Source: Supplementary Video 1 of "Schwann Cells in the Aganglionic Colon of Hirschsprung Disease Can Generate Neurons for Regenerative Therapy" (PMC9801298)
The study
The authors isolate Schwann-lineage cells from the thick extrinsic nerve bundles of the aganglionic colon (lacking enteric ganglia) of Ednrb-/- mice, a Hirschsprung model, grow them as neurosphere-like bodies, and test what they do after transplantation into colon without enteric neurons.

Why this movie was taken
The file has no descriptive caption. The text cites Video 1 for transplanted cells near host nerve fibres and Video 2 for live calcium imaging; the green-only widefield frames look like the latter, so the numbering may be swapped. This is unsure. If so, the cells come from Wnt1-GCaMP5-tdTomato Ednrb-/- mice and were injected into mouse colon whose enteric neurons had been ablated with diphtheria toxin; the muscle layer was dissected 7 days later and imaged while electrical field stimulation (EFS) pulses were given. Green is probably GCaMP5 (brighter when calcium rises). One panel; stated sampling 40 Hz, but movie playback timing, pulse times and scale are not given.

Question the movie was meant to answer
Does the calcium signal of the transplanted cells change during the recording with EFS, and if so where and with what time course?

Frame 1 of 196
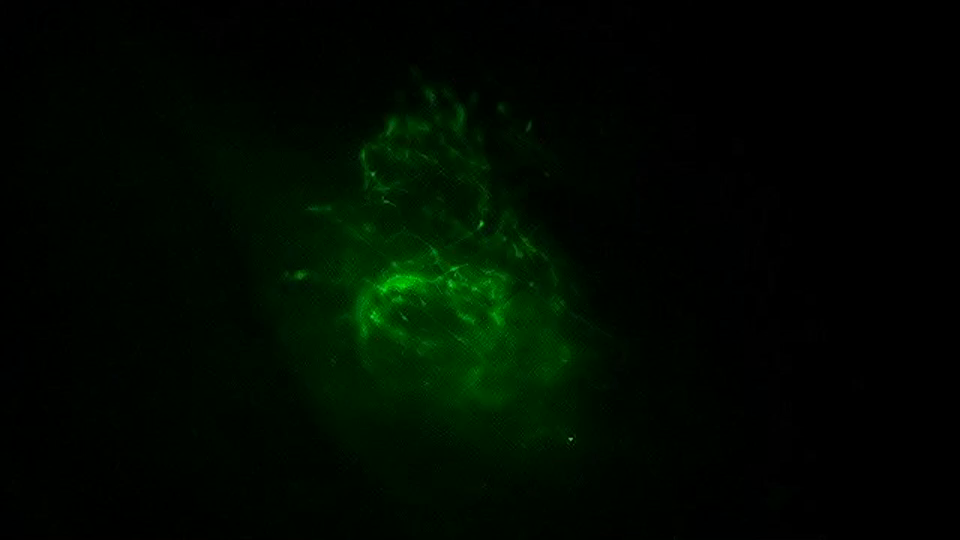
The graft appears to have settled in the colon muscle as dense clusters joined by a looser network of cells and processes. If this is the calcium recording, the signal is GCaMP5 carried only by the transplanted Wnt1-lineage (neural crest-derived) cells, so the host muscle and any surviving host nerve fibres are unlabelled. The densest cells form a curved band, while others near it have small bodies with thin processes that reach between clusters. A few elongated cells lie apart, perhaps having migrated from the injection site. These shapes fit Schwann-like cells or young neurons, but shape alone cannot separate them.

The host's enteric neurons were ablated, so the experiment asks whether the graft can respond in their place. In excitable neurons, a field pulse opens voltage-gated sodium and calcium channels, and calcium rises within milliseconds, then decays over about a second or more. Glia usually respond later and more slowly, often to ATP or other transmitters acting through receptors that release stored calcium.

This single frame gives only a starting level, and whether a pulse has already been given is unknown. The bright band may hold more calcium, but stacked cells, stronger GCaMP5 expression and out-of-focus light would look the same; only change over time will report activity.

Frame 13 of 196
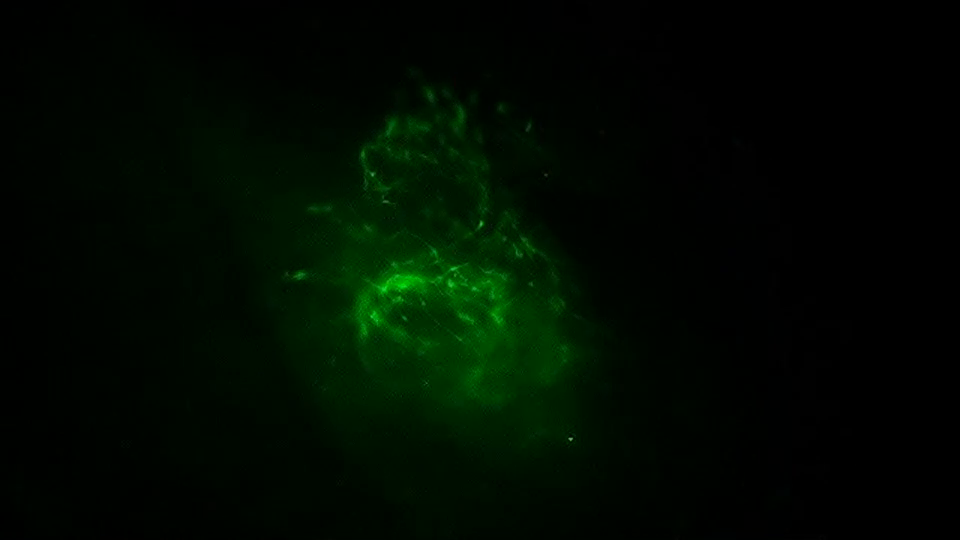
The graft stays at a resting level over this stretch. No cell body, process or cluster shows a GCaMP5 rise that stands out from the flicker between neighbouring frames. The curved band, the small cells beside it and the outlying elongated cells keep nearly the same relative brightness, so the band's signal looks like a steady baseline, set by cell density, indicator level or resting calcium, rather than a brief calcium spike. A slow glial-type rise or decay could still be missed, because the real time between these frames is unknown.

The cells also hold their positions, so the underlying muscle is not visibly contracting, perhaps because it is relaxed or restrained by pinning or drugs. Either no pulse has arrived yet, or one arrived and evoked no detectable response; without pulse times, this stretch serves only as a provisional baseline for later changes.

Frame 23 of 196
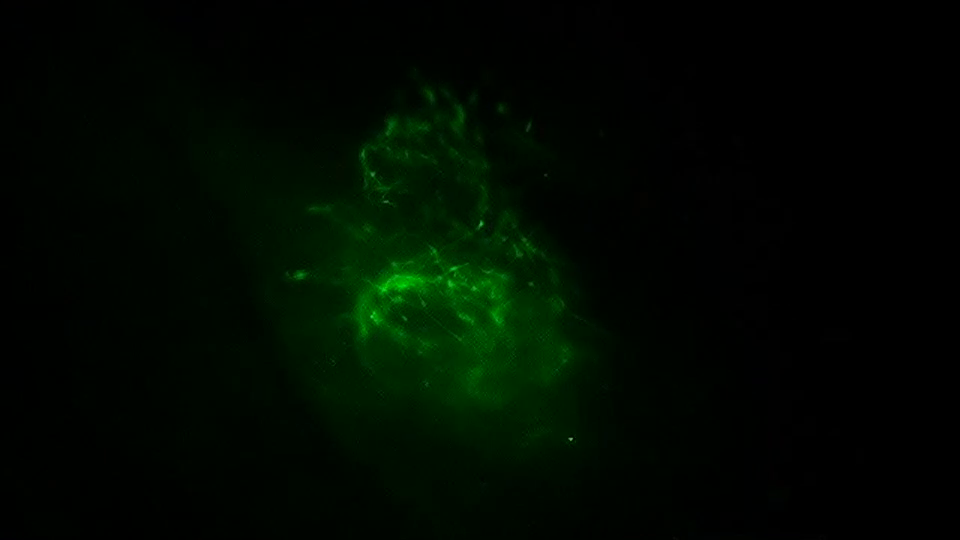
The grafted cells remain at rest, with no GCaMP5 rise in the curved band, the small cells and processes beside it, or the outlying elongated cells that exceeds the flicker between frames. Resting calcium is probably being held low by pumps and exchangers in the plasma membrane and internal stores. No cell flashes on its own and no wave passes between neighbours, so the graft shows no visible spontaneous activity here, although small signals inside the crowded band could be hidden by out-of-focus light.

The muscle also stays still, so any later rise that appears without movement would be easier to read as calcium. This extends the provisional baseline but does not show that the cells are unresponsive. If each movie frame were one 40 Hz sample, these ten frames would span only about a quarter of a second, too short to judge a slow glial response.

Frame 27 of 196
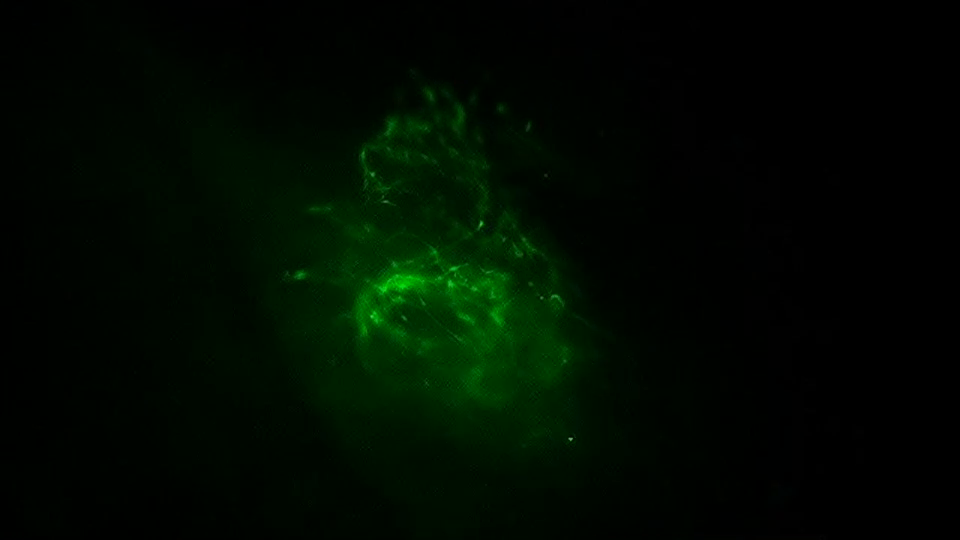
A few cells at the graft's outer edge, on the side of the curved band away from the isolated elongated cells, may be starting the first local GCaMP5 rise. There, a faint, blurred patch gains a bright point and then a distinct arc, probably a small cell body with a curved process. The change builds over about three frames and is still present at the end, so it outlasts the flicker. A second small point farther along the same edge also becomes clearer.

If this is calcium, it probably enters through voltage-gated channels or leaves internal stores in a few responsive cells. The curved band and the outlying cells stay steady, so the graft is not responding as a whole. A pulse could recruit only cells that are excitable or receive transmitter, but spontaneous activity fits too. The arc also sharpens as it brightens, so a slight local focus shift or video compression could mimic a rise; a later decay in place would favour calcium.

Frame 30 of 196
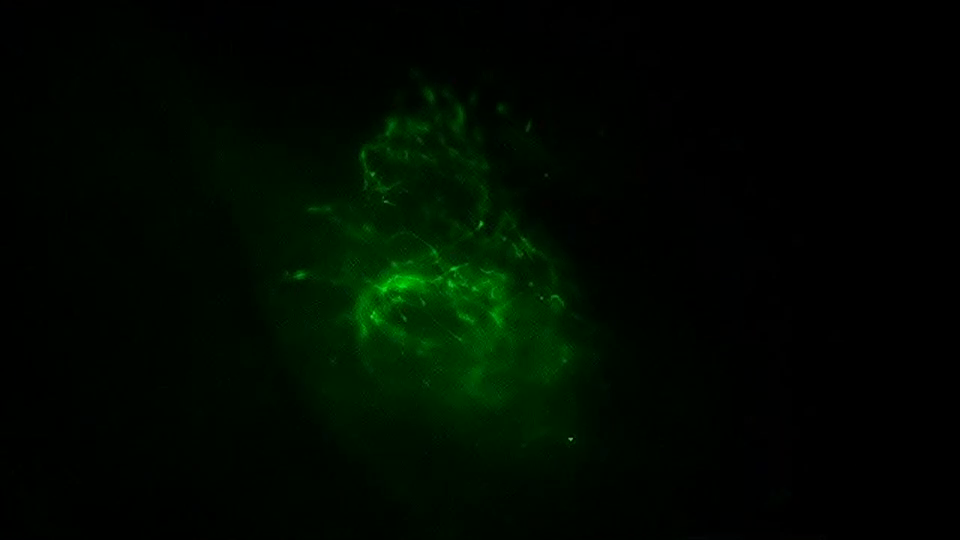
The cell at the graft's outer edge has reached the top of its calcium rise and begins to recover. Its arc, which roughly doubled in brightness over about three frames, peaks at frame 28 and has given back about a fifth of the gain by frame 30. The small point beside it, which led the arc by about a frame, is still raised. The two may be parts of one cell, such as a varicosity and the rim of a cell body. A sharp small cell close by does not change, so focus explains the arc poorly.

A second, fainter cell now joins in the looser network, far from the edge: it emerges just below one of the brighter elongated cells from about frame 28 and is clear by 30. No cell between the two sites brightens, so calcium is not passing across the graft. The cells may fire independently, or share an input that reaches them at slightly different times. At one 40 Hz sample per frame the two onsets differ by about 0.1 s.

The curved band and the outlying cells show no discrete rise, and the muscle remains still.

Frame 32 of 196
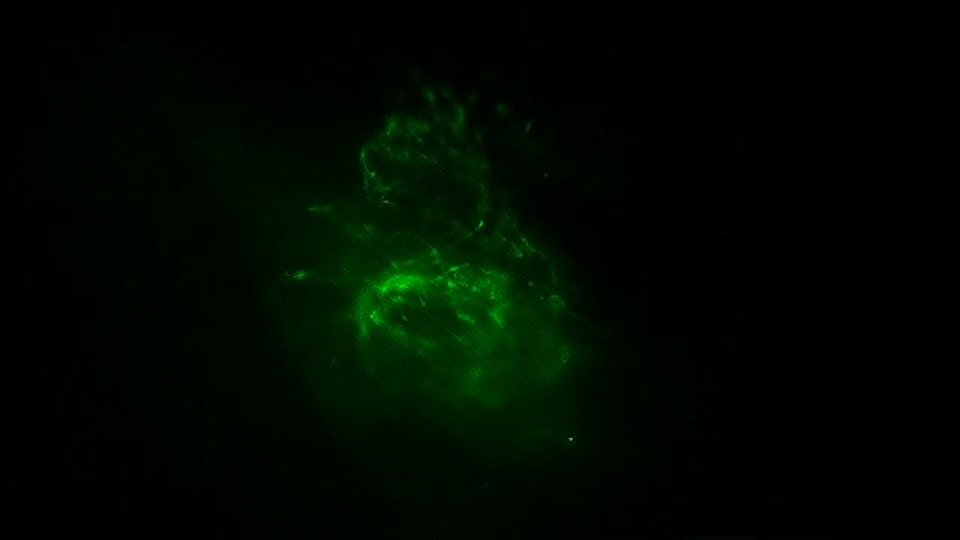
The cell at the graft's outer edge is now clearing its calcium. The arc loses gain until it is at about half its peak by frame 32, and the point beside it falls by about half in the same frames. The rise and fall occur in place, with a faster upstroke than decay, as expected when a brief calcium entry or store release is followed by pumping and by slow release of calcium from the indicator. The long thin processes also lose contrast, but the whole field dims over these frames, including tissue outside the graft; the arc and point fall far more than this.

If each frame is one 40 Hz sample, the half-fall takes only about 0.1 s, quick for GCaMP5, so the movie may skip samples.

The fainter cell in the looser network does not follow. It holds its raised signal, so the two sites run separate time courses. The band and outlying cells show no discrete rise, no wave crosses the graft, and the muscle does not visibly contract. The kinetics suit an excitable cell, but without pulse times the event could be evoked or spontaneous.

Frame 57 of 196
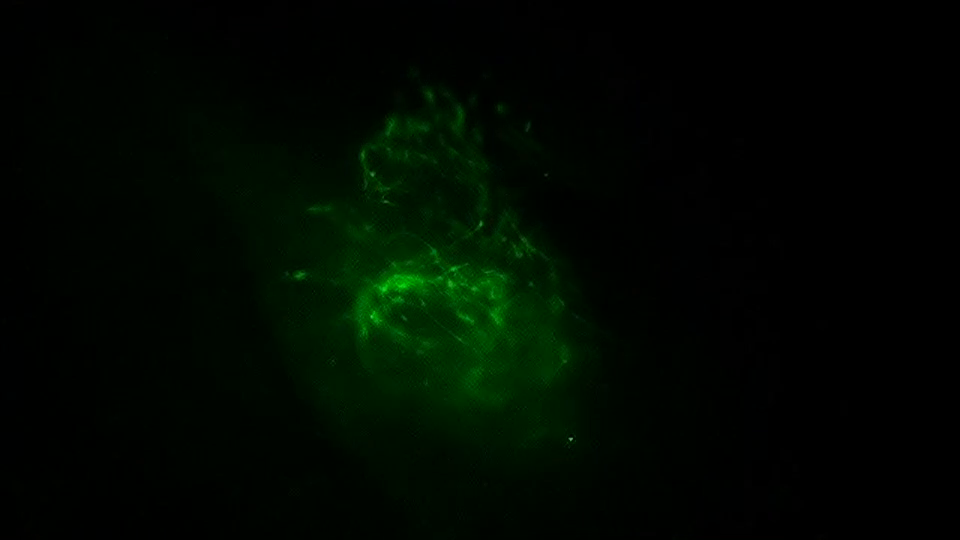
The graft completes its first transients and then rests. At the outer edge the arc and point return to their starting level by about frames 36–40, leaving only the faint rounded patch that was there before. The whole event in the arc lasts roughly a dozen frames, or about 0.3 s at one 40 Hz sample per frame, so calcium was raised briefly and cleared fully.

The fainter cell in the looser network behaves differently. It stays on a plateau until about frame 43, then drops to baseline by about 49, some 20 frames in all. A longer plateau could mean repeated firing or slower store release. The final step coincides with a jump in the brightness and texture of the whole image, so its exact end is less certain than that of the edge cell.

From about frame 50 no cell, process or cluster shows a discrete rise. The process crossing the gap inside the band becomes easier to trace without a travelling front, probably a neurite or Schwann-like extension seen near the detection limit. The muscle shows no contraction.

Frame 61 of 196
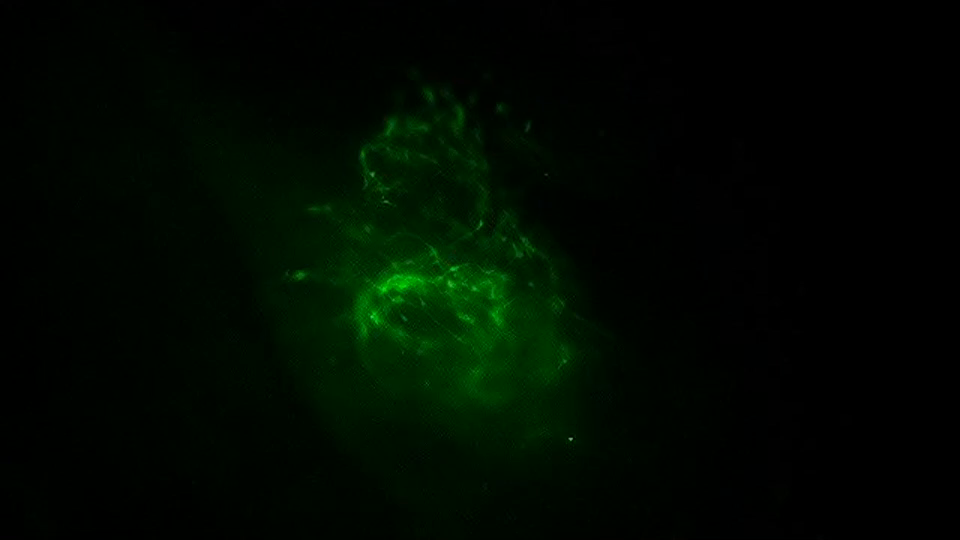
Most of the graft is at rest, and the broad brightening over the last few frames is probably not calcium. The curved band and the diffuse glow brighten, but so do the outlying elongated cells, the looser network and tissue well outside the graft, all together. GCaMP5 sits only in the grafted cells, so a lift that includes the empty margin fits a fluctuation in illumination or exposure better than many cells admitting calcium at once.

Within that shared lift, one place may be starting a rise of its own. In the limb of the band nearer the outlying cells, the tissue beside its brightest cell gains a few per cent more than its surroundings by frame 61. It is too small here to call.

No single cell flashes, no wave front crosses the graft and the cells hold position, so this stretch gives no sign of a graft-wide response to a field pulse.

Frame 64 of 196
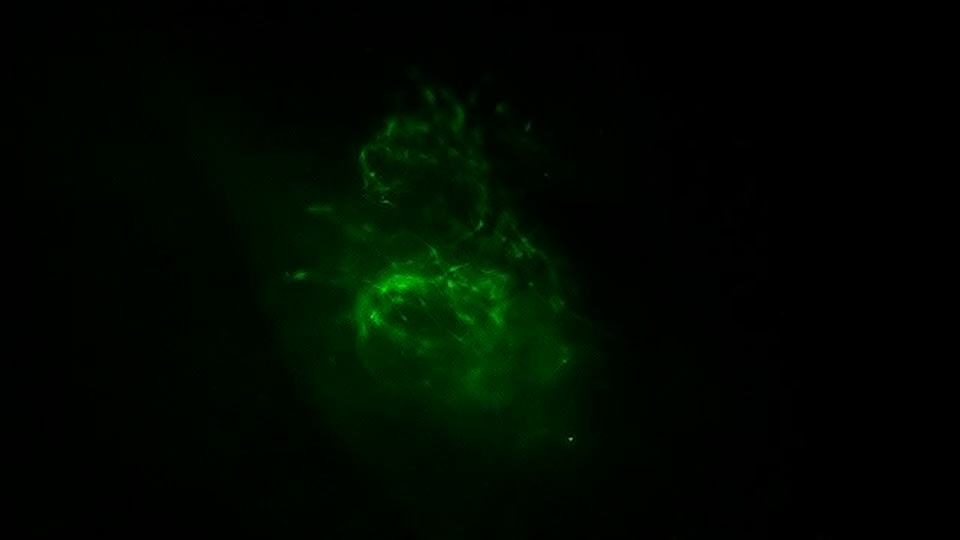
One limb of the curved band, the one nearer the outlying elongated cells, begins a local calcium rise while the rest of the graft stays at baseline. The tissue along its inner border, including its brightest cell, gains steadily across frames 61–64, against a whole field that is dimming. The gain is modest, reaching under a tenth of the local brightness by frame 64, and it is blurred and elongated, so the active cell probably lies below the focal plane or among stacked neighbours that dilute its signal.

The field-wide lift eases back in the graft, the outlying cells and the tissue beyond the graft together, as expected of light fluctuation and not of calcium clearance. The process crossing the gap inside the band becomes harder to follow in the same dimming. No wave crosses the graft and the muscle does not visibly contract.

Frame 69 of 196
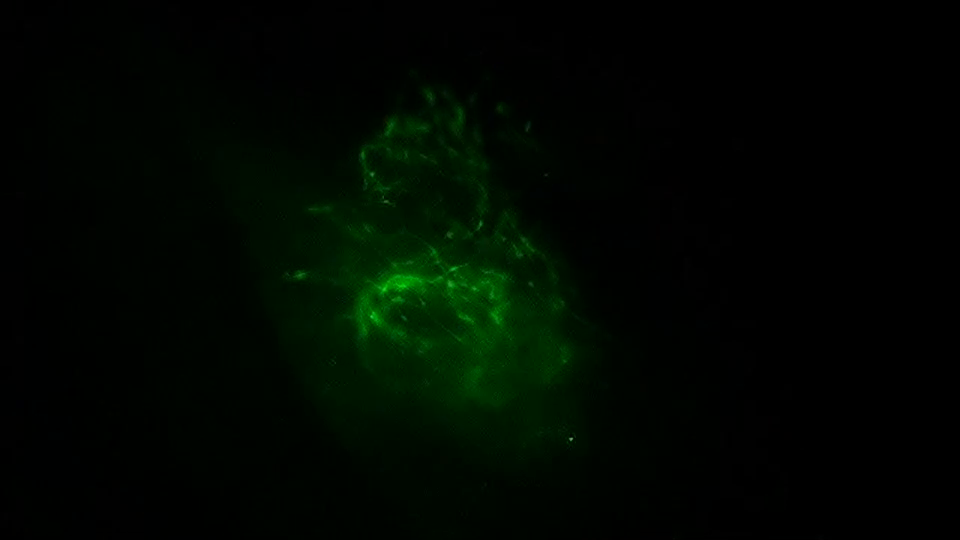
A small cell in the space between the curved band and the looser network fires a clear calcium transient. Almost nothing was visible there until frame 64; a compact, rounded cell body appears at 65, nearly doubles the local brightness by 67 and holds to 69. At one 40 Hz sample per frame the rise takes about 50–75 ms, quick enough for voltage-gated calcium entry and suggestive of a neuron-like cell, although fast store release is possible. The adjacent branching cell does not respond.

The rise in the band limb nearer the outlying cells peaks at about the same time, frames 66–68, and the faint strand that continues from it beneath the band's gap now starts to brighten, several frames later than the limb. Calcium could be spreading along one elongated cell or from one cell to the next, or two neighbours could be firing in turn.

So at least two separate sites are active together. A shared pulse could do that, but the gradual limb rise and the abrupt cell-body rise began several frames apart, and independent firing fits as well. The outlying cells show no discrete rise and the muscle stays still.

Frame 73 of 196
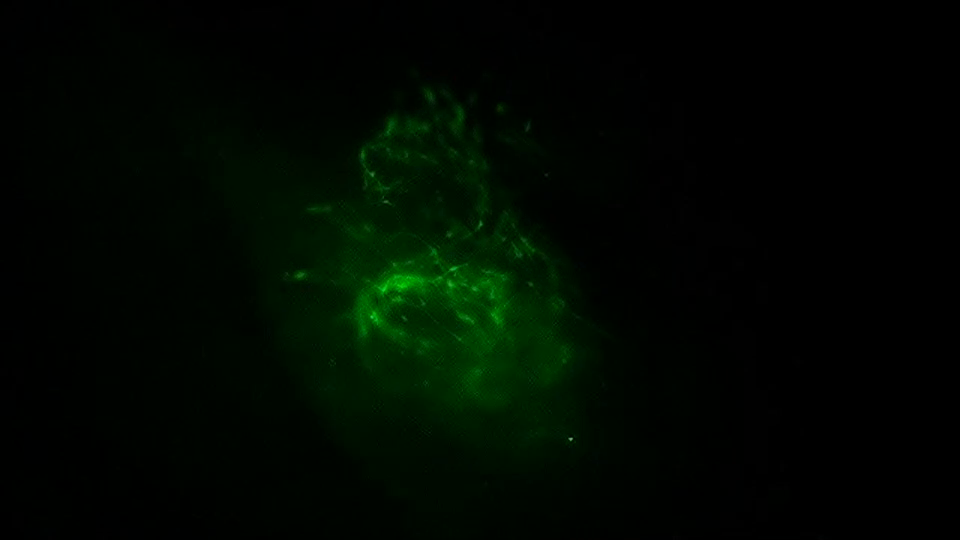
The small cell between the curved band and the looser network has begun to clear its calcium, but slowly. It holds its plateau to about frame 71 and still keeps around four-fifths of its gain at 73. A fast rise followed by a slower fall in place is the course expected of a calcium transient reported by GCaMP5, and its unchanged neighbours make focus an unlikely cause.

The strand beneath the band's gap reaches its own peak at about frame 71, several frames after the band limb it runs from, whose signal is already falling. That order fits calcium moving along an elongated cell or between adjoining cells, though two neighbours firing in turn would look the same. At the very end a faint elongated cell just outside the looser network, toward the outer edge, starts to brighten.

The long process arching above the band is traceable again without a front travelling along it. The band's crest, the branching cell and the outlying cells stay near baseline, and the muscle does not move.

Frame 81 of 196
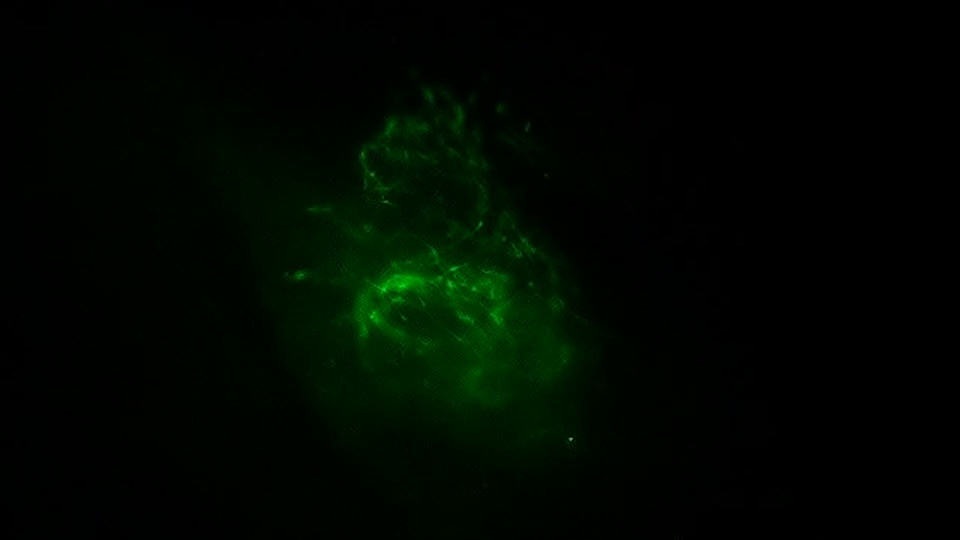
Several grafted cells finish or run calcium transients in this stretch, each on its own schedule. The small cell between the band and the looser network keeps dimming, passing half of its peak gain at about frame 79, some ten frames after the peak. At one 40 Hz sample per frame that is about 0.25 s, a plausible pace for pumps, exchangers and the indicator itself.

The faint elongated cell just outside the looser network, toward the outer edge, is now the most active. It brightens through frames 73–79, nearly doubling its low signal, and has just turned down by 81. Its rise, over about seven frames, is slower than that of the small rounded cell, which could reflect a slower calcium source, a burst of firing or a position below focus. The band limb nearer the outlying cells is back near baseline, and the strand beneath the gap is still falling.

The fine processes weaken together near the end, probably faint detail being lost and not calcium. No wave links these distant cells, and the muscle does not visibly contract.

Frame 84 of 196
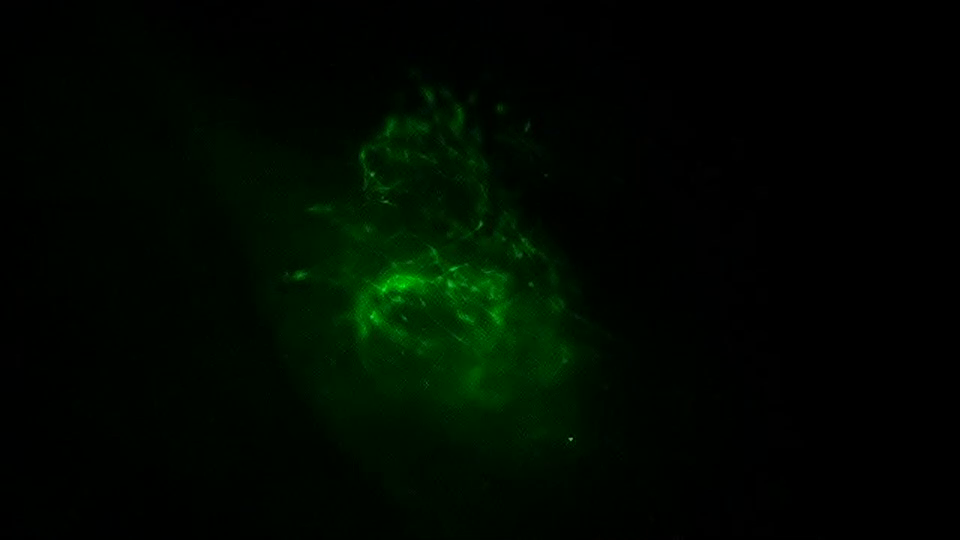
The graft is recovering from its recent single-cell transients. The faint elongated cell outside the looser network loses most of its gain between frames 81 and 84, the strand beneath the band's gap eases further, and the small cell between band and network keeps about a third of its peak gain. These cells are clearing calcium at different rates, as expected if each fired on its own.

The curved band and the glow beneath it brighten modestly in the last frames, but the outlying elongated cells and the tissue beyond the graft brighten with them. This is the same kind of field-wide lift seen around frame 61, so a change in illumination explains it better than a second graft-wide calcium rise. No new cell flashes, no wave crosses the graft and the muscle does not visibly contract.

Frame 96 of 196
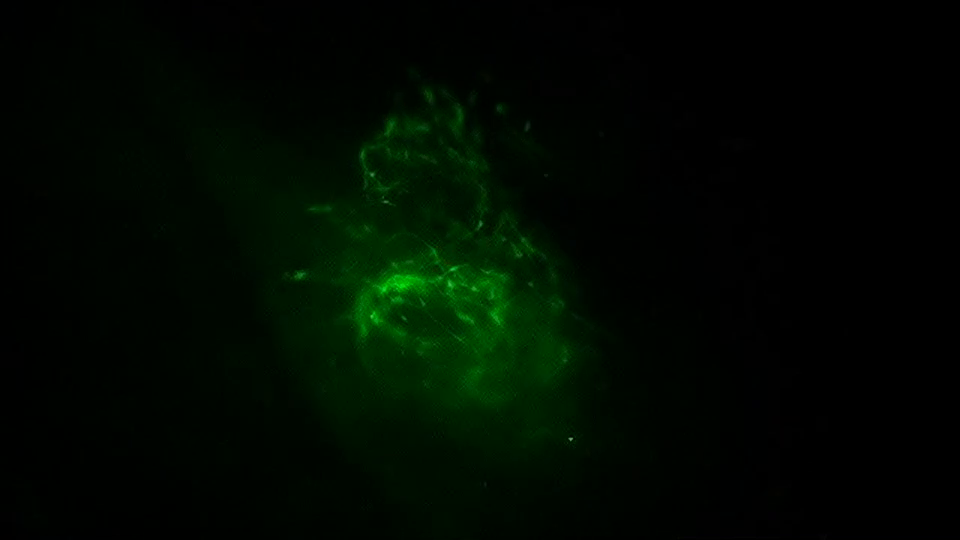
The crest of the curved band gives a small, brief calcium rise. A patch at its inner edge, about the size of a cell body, gains roughly a tenth over its neighbours from about frame 88, peaks near 92 and has fallen by about half at 96. Because the crest is already bright and stacked, a strong transient in one cell would appear diluted like this; the neuron-like or glial nature of the cell cannot be told.

The earlier cells finish recovering. The faint elongated cell outside the looser network is back at its starting level by about frame 91, and the small cell between band and network by about 96, roughly 30 frames after it fired. At one 40 Hz sample per frame its whole transient took about 0.8 s.

The field as a whole dims to frame 89 and then brightens again, in the outlying cells and empty margin as much as in the graft, so this is not an evoked response of many cells. No wave spreads and the muscle does not visibly contract.

